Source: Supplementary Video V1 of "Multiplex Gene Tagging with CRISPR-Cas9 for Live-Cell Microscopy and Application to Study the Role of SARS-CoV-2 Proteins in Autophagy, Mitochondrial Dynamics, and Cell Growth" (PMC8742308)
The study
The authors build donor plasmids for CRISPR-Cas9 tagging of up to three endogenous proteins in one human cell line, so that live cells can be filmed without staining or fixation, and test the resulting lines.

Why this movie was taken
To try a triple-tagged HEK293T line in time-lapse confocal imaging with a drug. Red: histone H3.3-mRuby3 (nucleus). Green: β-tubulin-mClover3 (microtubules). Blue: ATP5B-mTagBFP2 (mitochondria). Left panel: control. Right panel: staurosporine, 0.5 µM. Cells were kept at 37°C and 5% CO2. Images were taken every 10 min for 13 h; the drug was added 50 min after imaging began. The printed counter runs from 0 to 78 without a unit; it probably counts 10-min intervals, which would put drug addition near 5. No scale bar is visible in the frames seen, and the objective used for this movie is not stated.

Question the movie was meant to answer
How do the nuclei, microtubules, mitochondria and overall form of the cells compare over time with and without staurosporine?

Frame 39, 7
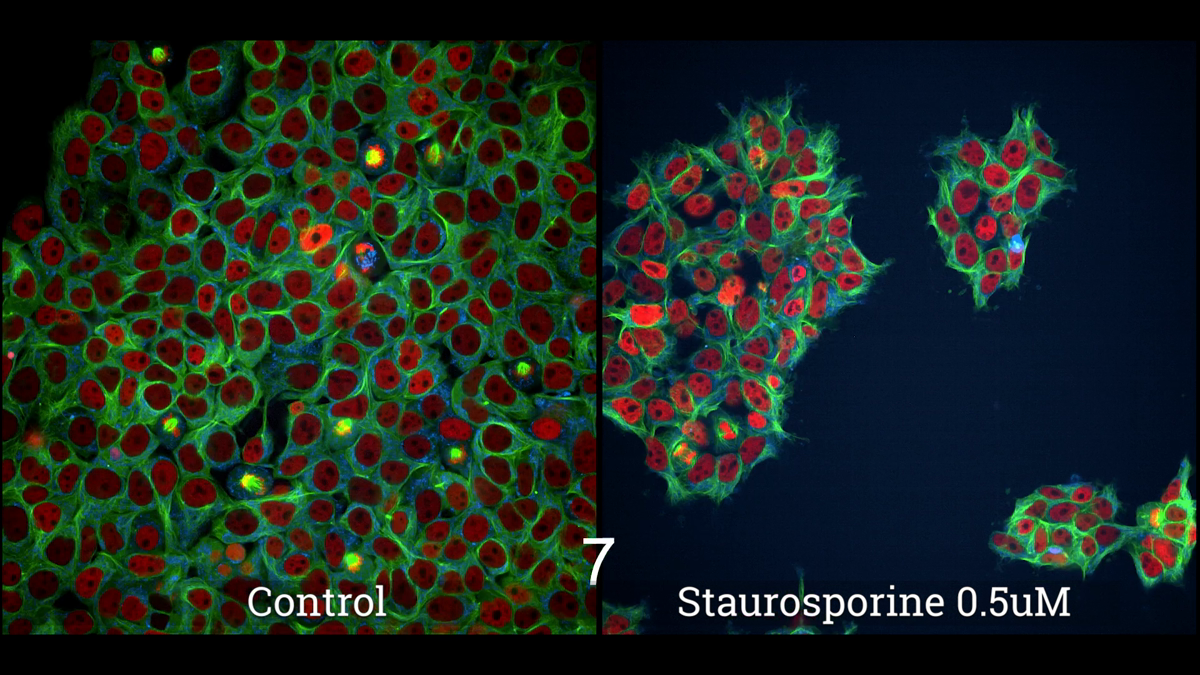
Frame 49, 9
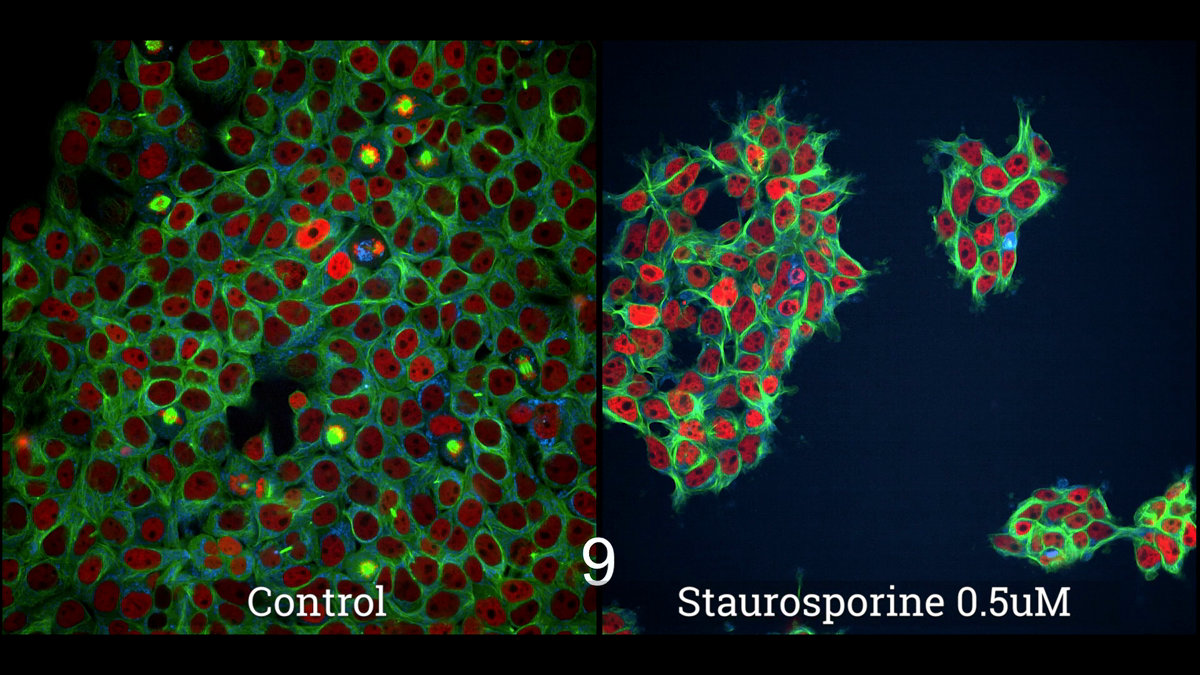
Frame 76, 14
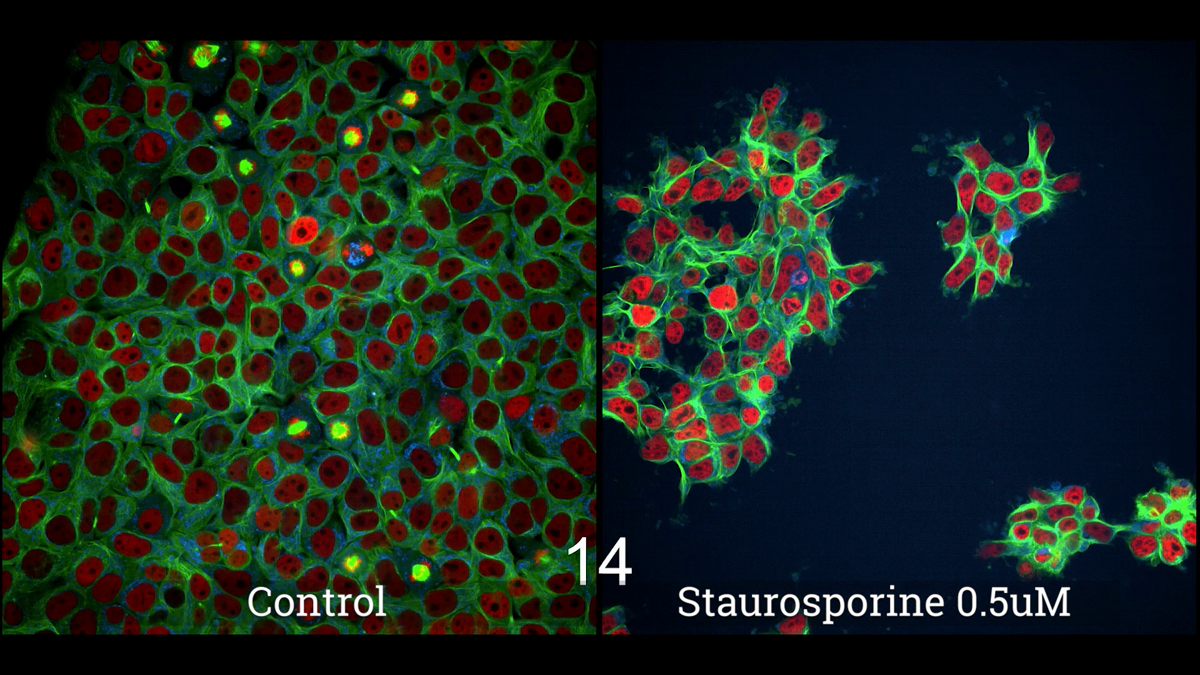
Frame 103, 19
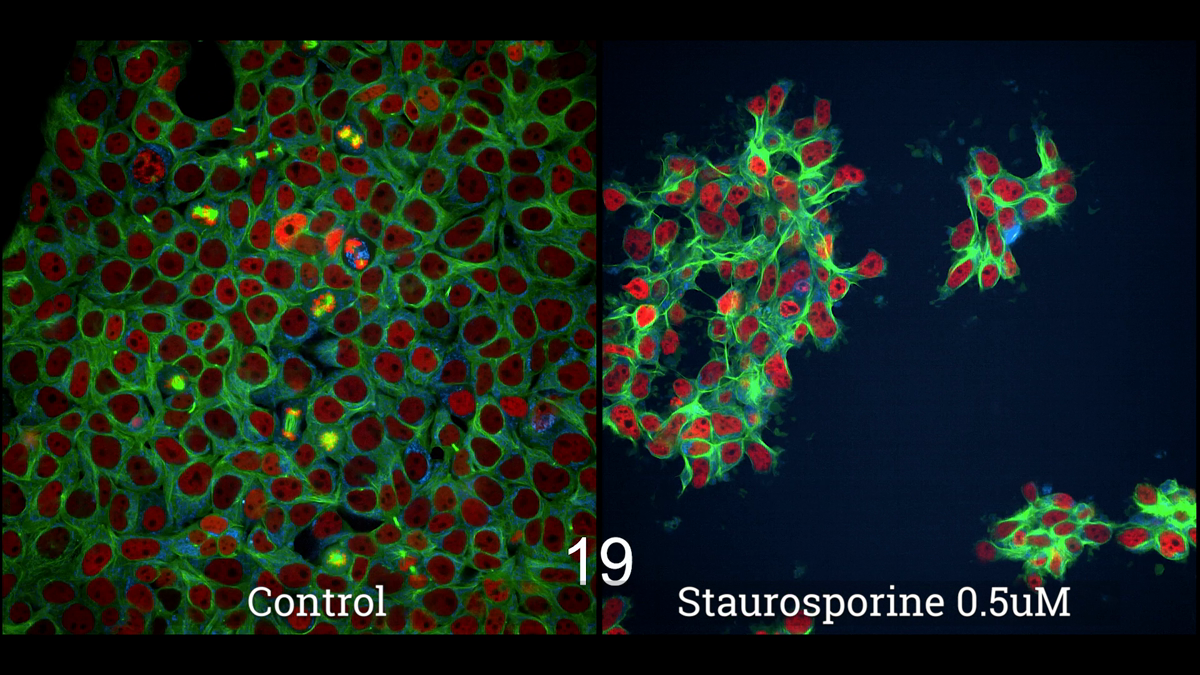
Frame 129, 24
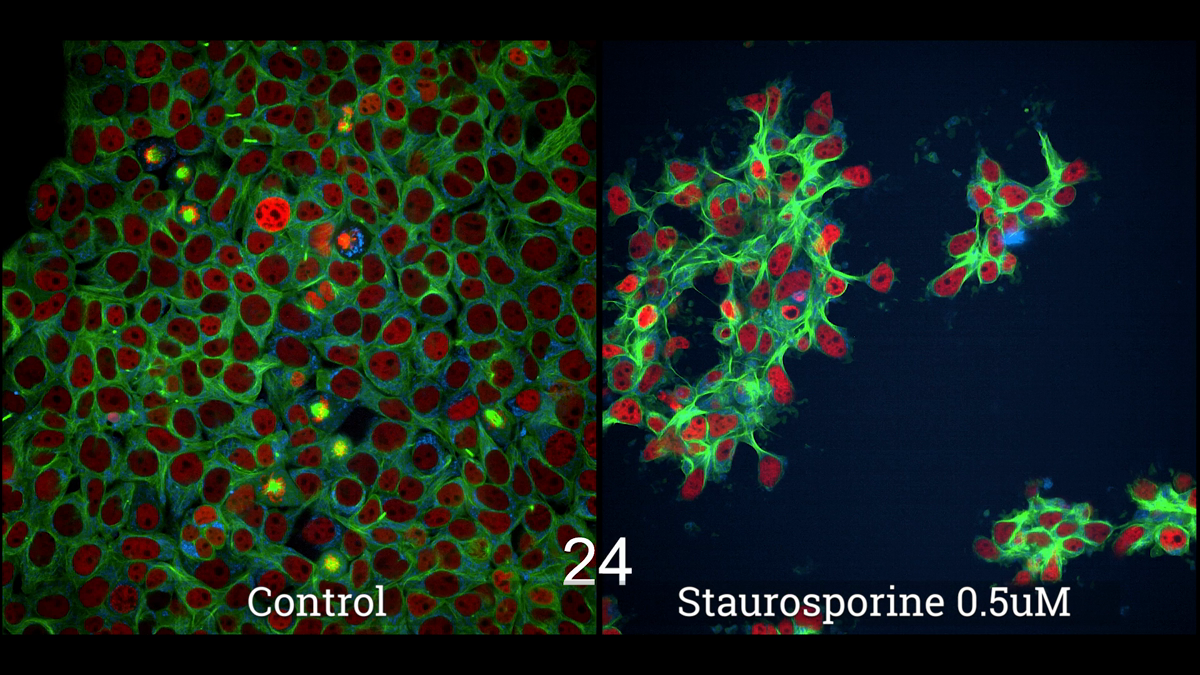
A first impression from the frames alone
Treated islands separate into nucleus-poor, tubulin-rich centres and nuclei carried at the outer tips of arms. Frames: as the islands retract, many nuclei lie at the ends of arms with tubulin cables trailing toward the centre. From about frame 193 the upper large island is a broad, frayed tubulin-containing sheet with very few in-plane nuclei, and it lasts for hours. Simple loss of tension would more readily give rounded cells with central nuclei. Inference: cell bodies may crawl or be pushed outward by microtubule motors while old cell-cell contacts hold the rear cytoplasm, leaving a shared mat of tails. Nuclei stacked out of plane are the main alternative.

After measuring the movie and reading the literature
Some drugged edge cells crawl away trailing microtubules
After staurosporine, nuclei in islands of kidney-derived cells end up nearer the island edge, some edge cells move off trailing microtubule cables, and one large island keeps a nucleus-poor mat whose missing nuclei cannot be traced in a single imaged plane.

The tests that would settle this claim, z-stacks, membrane or mosaic labels, and motor or contractility inhibitors, do not exist for this movie. What follows is from one optical plane of one treated field.

Staurosporine turns smooth HEK293T islands into spiky networks, and in-plane nuclei end up nearer the edge. In the upper part of the large island they finish 9.5 px from the edge, where random placement gives 16.3-21.7; the top-right island follows, and the bottom-right one does so only weakly. Without staurosporine, nuclei in Video V4 sit deeper than the random mean in 13 of 14 samples and shallower in one.

The nucleus-poor mat is clear in one of three islands, where its tubulin signal holds for about seven hours. The bottom-right island keeps about five central nuclei. Even the clear mat is no emptier than chance would give for its 13 remaining nuclei.

How nuclei got to the edge is less certain than the end state suggests. The 12 rim nuclei followed to late times travelled 29-109 px, 9 of them outward, against 7-34 px for 6 interior ones. But these are survivors. Comparing all tracked nuclei over equal windows, rim and interior do not differ in outward motion up to k30, and at k40 the gap is not significant (p=0.087). Early edge-ward shift is then largely the island shrinking around its nuclei; late exit of some cells is visible, and about six of the twelve have a tubulin cable beside them.

Meanwhile the panel loses nearly half its in-plane nuclei. Of 36 interior tracks lost, 22 ended smaller without brightening, as if slipping out of the section. Rim nuclei are lost too (30 of 42), and 13 of 66 losses may be linking failures. Whether lost nuclei lie above, detached or died is unknown. Diffuse red in the mat barely rises, but that test lacked a positive control.

The travelling cells resemble a known form: T47D cells moving nucleus-first with microtubule trails when Rho and contractility are inhibited (PMC4741548). Staurosporine also makes breast carcinoma cells grow processes and leave collectives, though in Walker cells it suppresses locomotion (abstract). Reduced contractility is an inference; motors are untested.

Fig. 3A pictures this state, while the text found speaks of cytoplasmic fragmentation and apoptotic bodies. I read it as a new case of a known kind, of modest interest.

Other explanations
1. Shared anucleate mat of abandoned tails, with motors carrying nuclei out (first reader). For: tubulin persists in the nucleus-poor zone, mitochondrial signal is visible in it, and one central nucleus moves across the mat to its edge over k37-k40. Against: many interior nuclei fade in place (22 of 36 lost); no early outward motion. No membrane label, z-stack or motor test. About 10%.

2. Nuclei out of plane over a living centre. For: in-place fading. Against, weakly: bleed-corrected diffuse red in the mat rises only from -5.5 to about -3 (nuclei about 95), a test with no positive control. About 40% as the main fate of missing central nuclei; it does not explain travelling cells.

3. Apoptosis or detachment. For: the authors' reading; a central cell fragments its nucleus and blebs (35 #13). Against: only 2 of 66 lost tracks brightened >=15%, but dim loss or detachment would not be caught.

4. Shrinking mask around still nuclei. For: it covers k6-k13, and equal-window outward motion is near zero to k30. Against: later edge distance falls below the null. It may explain much of the early half.

5. Drift, bleed or display. Against: neighbouring tracks move in different directions, control steady, bleed subtracted (slope about 0.33).

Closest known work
Nearest: PMC4741548 (opened). T47D cells under senescent medium move with the nucleus in front and microtubule-bundle trails behind; Rho, ROCK or myosin II inhibition favours the microtubule-rich extensions, and Rho/contractility inhibition is reported to recapitulate the phenotype. Same: nucleus-forward cells with microtubule tails, loss of contacts. Differs: cell line and treatment; my keyword reading returned no staurosporine passage. Left as new: the drug and cell type, and a lasting nucleus-poor mat in one island.

PMC8584475 (opened): staurosporine (50 nM) makes breast carcinoma collectives shrink, lose contacts, grow processes and shed single cells. Differs: dose; no nuclear position or tubulin in the passages read.

PMC2717979 (opened): staurosporine loosens actin and focal contacts; cited as inhibiting MLCK and PKC. Mechanism only.

PMC4684327 (opened, a check, one uninformative passage; abstract): neuron-like shape of 661W cells with staurosporine.

PMC1978012 (abstract only): staurosporine suppresses polarity and locomotion of Walker carcinoma cells, contrary evidence. PMC4048047 (abstract only): ARPE-19 nuclei and cell distribution.

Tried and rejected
Equal-window outward test, rim v interior: negative at k15-k30, p=0.087 at k40; my earlier claim that tip nuclei are mainly walking rim cells is withdrawn. Survival rim v interior: not significant (12/42 v 6/42, p=0.18). Far-from-nucleus fraction as proof of sorting: matches the null. Diffuse red as test of stacked nuclei: no positive control. Tubulin in front of and behind tip nuclei (9.7 v 62.9): circular, since tail direction was set from tubulin; blue/green ratio equal, 0.22 v 0.24. V4 gap fraction: unusable, dim nuclei missed.

